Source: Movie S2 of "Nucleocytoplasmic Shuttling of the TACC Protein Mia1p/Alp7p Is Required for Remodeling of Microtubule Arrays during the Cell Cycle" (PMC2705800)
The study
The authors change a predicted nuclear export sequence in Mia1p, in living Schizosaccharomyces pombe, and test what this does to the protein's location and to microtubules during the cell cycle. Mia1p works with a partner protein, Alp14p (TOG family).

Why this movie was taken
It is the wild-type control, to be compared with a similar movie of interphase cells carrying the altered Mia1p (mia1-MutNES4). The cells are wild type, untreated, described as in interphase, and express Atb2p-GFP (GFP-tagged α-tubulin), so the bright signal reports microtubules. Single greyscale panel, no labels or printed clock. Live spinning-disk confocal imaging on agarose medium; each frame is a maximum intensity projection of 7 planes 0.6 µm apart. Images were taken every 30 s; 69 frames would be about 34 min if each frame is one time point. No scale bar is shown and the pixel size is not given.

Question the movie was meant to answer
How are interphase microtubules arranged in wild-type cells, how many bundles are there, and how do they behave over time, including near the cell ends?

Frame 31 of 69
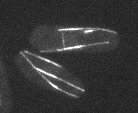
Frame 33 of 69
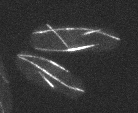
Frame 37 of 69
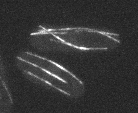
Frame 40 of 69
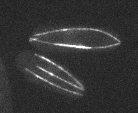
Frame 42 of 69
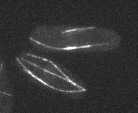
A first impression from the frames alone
The microtubule array seems to alternate between the two cell ends over several minutes. The bundles of the lower cell seem to favour one end and then the other as a group. Ends gather at the end that points away from the upper cell's far tip in frames 30-34. The opposite end holds all three in frames 39-40 while the first is empty. The first end is filled again and the second cleared in frames 43-47. The second is mainly occupied in frames 51-55, and the first again in frames 60-61. The notes treat the synchronous losses (frames 37-39 and 42-43) as separate chance events, but together they look like a coarse to-and-fro swing. At 30 s per frame a full cycle would take roughly 7 min. Independent dynamic instability of each plus end predicts no such coordination. Possible causes are mechanical coupling of bundles through the nucleus, or a catastrophe activity that alternates between tips; minutes-scale Cdc42 oscillation between fission yeast tips is known from other work, but a link here is a guess. The pattern is imperfect: single arms still touch the other end in frames 33-34 and 55, and only about two cycles are seen in one cell.

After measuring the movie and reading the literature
Microtubules briefly favour one cell end, then other
In one of two normal fission yeast cells, all three microtubule bundles pulled back from one end together and then from the other, once in about seven minutes, but the movie does not show that this is a regular swing.

Interphase fission yeast carry a few microtubule bundles whose plus ends grow to the cell tips, pause and shrink back. The first reader thought that all bundles of the lower wild-type cell swing together between the tips about every 7 min.

What would settle this cannot be run here: more wild-type cells and a nuclear marker. The tests that could be run for a regular swing came out against it. The upper cell shows no same-side correlation, frames 1-27 show none, and the autocorrelation rebound is no larger than in shuffled tracks.

What is seen is one episode in 1 of 2 cells. At frames 37-38 all three left arms shrink by 24-32% of cell length; at 39-40 all three bundles touch the right tip and none the left. At 42-44 the right arms shrink, and for 43-47 three ends sit at the left tip and none at the right. At 47-50 the left arms go again. Automatic counts agree. The claimed opening (30-34) and closing (60-61) phases are not one-sided.

Is this more than independent arms would do? One-sided 3:0 occupancy occurs in 9 frames against 1.3-1.8 expected; this holds for different tip zones, with reading noise and after correcting for window choice. Imposed swings of 15-25% are detected by the test. But seven of the nine frames belong to the one episode; without it the excess vanishes (p=0.18), and triple losses alone are unremarkable. The p values do not correct for having picked this feature and this cell.

The ordinary explanation is coincidence, prolonged because arms that shrink together regrow together. I simulated that: realistic arms still reach nine frames with p=0.002, nearly clockwork arms with p=0.045. It is therefore only a partial fit, and a real, brief influence shared by arms at one tip remains a serious rival. A jolt or focus change is unlikely, since the neighbouring cell does not change in step. The faint nuclear haze stays near mid-cell, which is weak evidence against nuclear coupling. The cause is untested, and nothing here bears on Cdc42.

The paper uses the movie only to compare bundle number and curving (Figures 4 and S1 add nothing). The nearest paper opened, PMC8015250, calls bundles independent and cites microtubule-driven oscillation of the spindle pole body. Grouped tip alternation was not found, but key older papers were not available.

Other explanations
1. A real short-lived shared catastrophe influence on arms at one tip (local cortex, kinesin-8 or tubulin state), about 27%. For: losses at one tip while the other is full; 9 one-sided frames vs 1.3-1.8. Against: one episode, 1 of 2 cells, not in frames 1-27. Cause untested, no marker. 
2. Coupling through the nucleus or joint sliding of the bundles, about 13%. For: bundle mid-points move together (52, 37, 50% at frame 37; 71, 52, 64 at 38; 28, 31, 30 at 45), but mid-points follow from arm lengths too, since lengths change at the same time (67 to 48% for one bundle at 37-38). Against: faint nuclear haze stays at 47-51% in frames 37-50; |r| with D at most 0.23. The haze estimate is crude (microtubules contaminate it around frames 20-25 and late). 
3. Link to Cdc42 tip oscillation, about 3%. For: 4-6 min periods in a model paper. Against: no period here; no Cdc42 signal. 
4. Artefact (jolt, focus, dropped frames, reading error), about 2%. Against: frame differences at 37-38 and 42-43 are ordinary (9.3, 8.9), the upper cell does not change in step, result survives reading noise, automatic counts agree.

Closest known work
Nearest opened: PMC8015250 (passages opened). Its introduction says interphase bundles are several independent antiparallel bundles with repeated growth and shrinkage that push the nucleus, and that the spindle pole body shows microtubule-dependent oscillations along the cell axis (citing Tran 2001). Same: axial to-and-fro driven by bundles. Left as new: all three bundles leaving one tip together, then the other, once, in one cell. 
PMC4154295 (opened): wild-type dwell 0.9 min, catastrophe 0.79/min, growth 3.5 and shrinkage 12.2 um/min, per microtubule; no synchrony in passages read. 
PMC6216294 (opened): kinesin-7/kinesin-8 control of catastrophe at cell ends, per microtubule; no cross-bundle synchrony in passages read. 
PMC7464287 (opened): model of anticorrelated Cdc42 tip oscillations, 4-6 min; no microtubule alternation in passages read. 
PMC3282699 (abstract opening only): kinesin-8 promotes catastrophe at cell ends. 
A search for correlated catastrophes at one end found nothing closer. Tran 2001 and the force- and length-dependent catastrophe work were not found in the open set, so not checked.

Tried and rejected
Periodicity by autocorrelation: rebound not above shuffled. Regrowing-together as a full explanation: realistic version p=0.002, clockwork version p=0.045, so at best partial. Nuclear coupling from haze: no clear movement, crude estimate. Upper cell by automatic half-cell tracking: no same-side correlation. The same tracker on MutNES4 gave positive correlations for all arm pairs tested (0.49, 0.40, cross 0.34) and reach of 0 at both tips for much of the movie, when microtubules curl round the tip; I judge this a tracking failure and do not use it. MutNES4 automatic tip counts: tip-to-tip r=-0.27, trough about -0.2. Frames 57-69 were left out of track statistics because bundles cross and identities are lost.

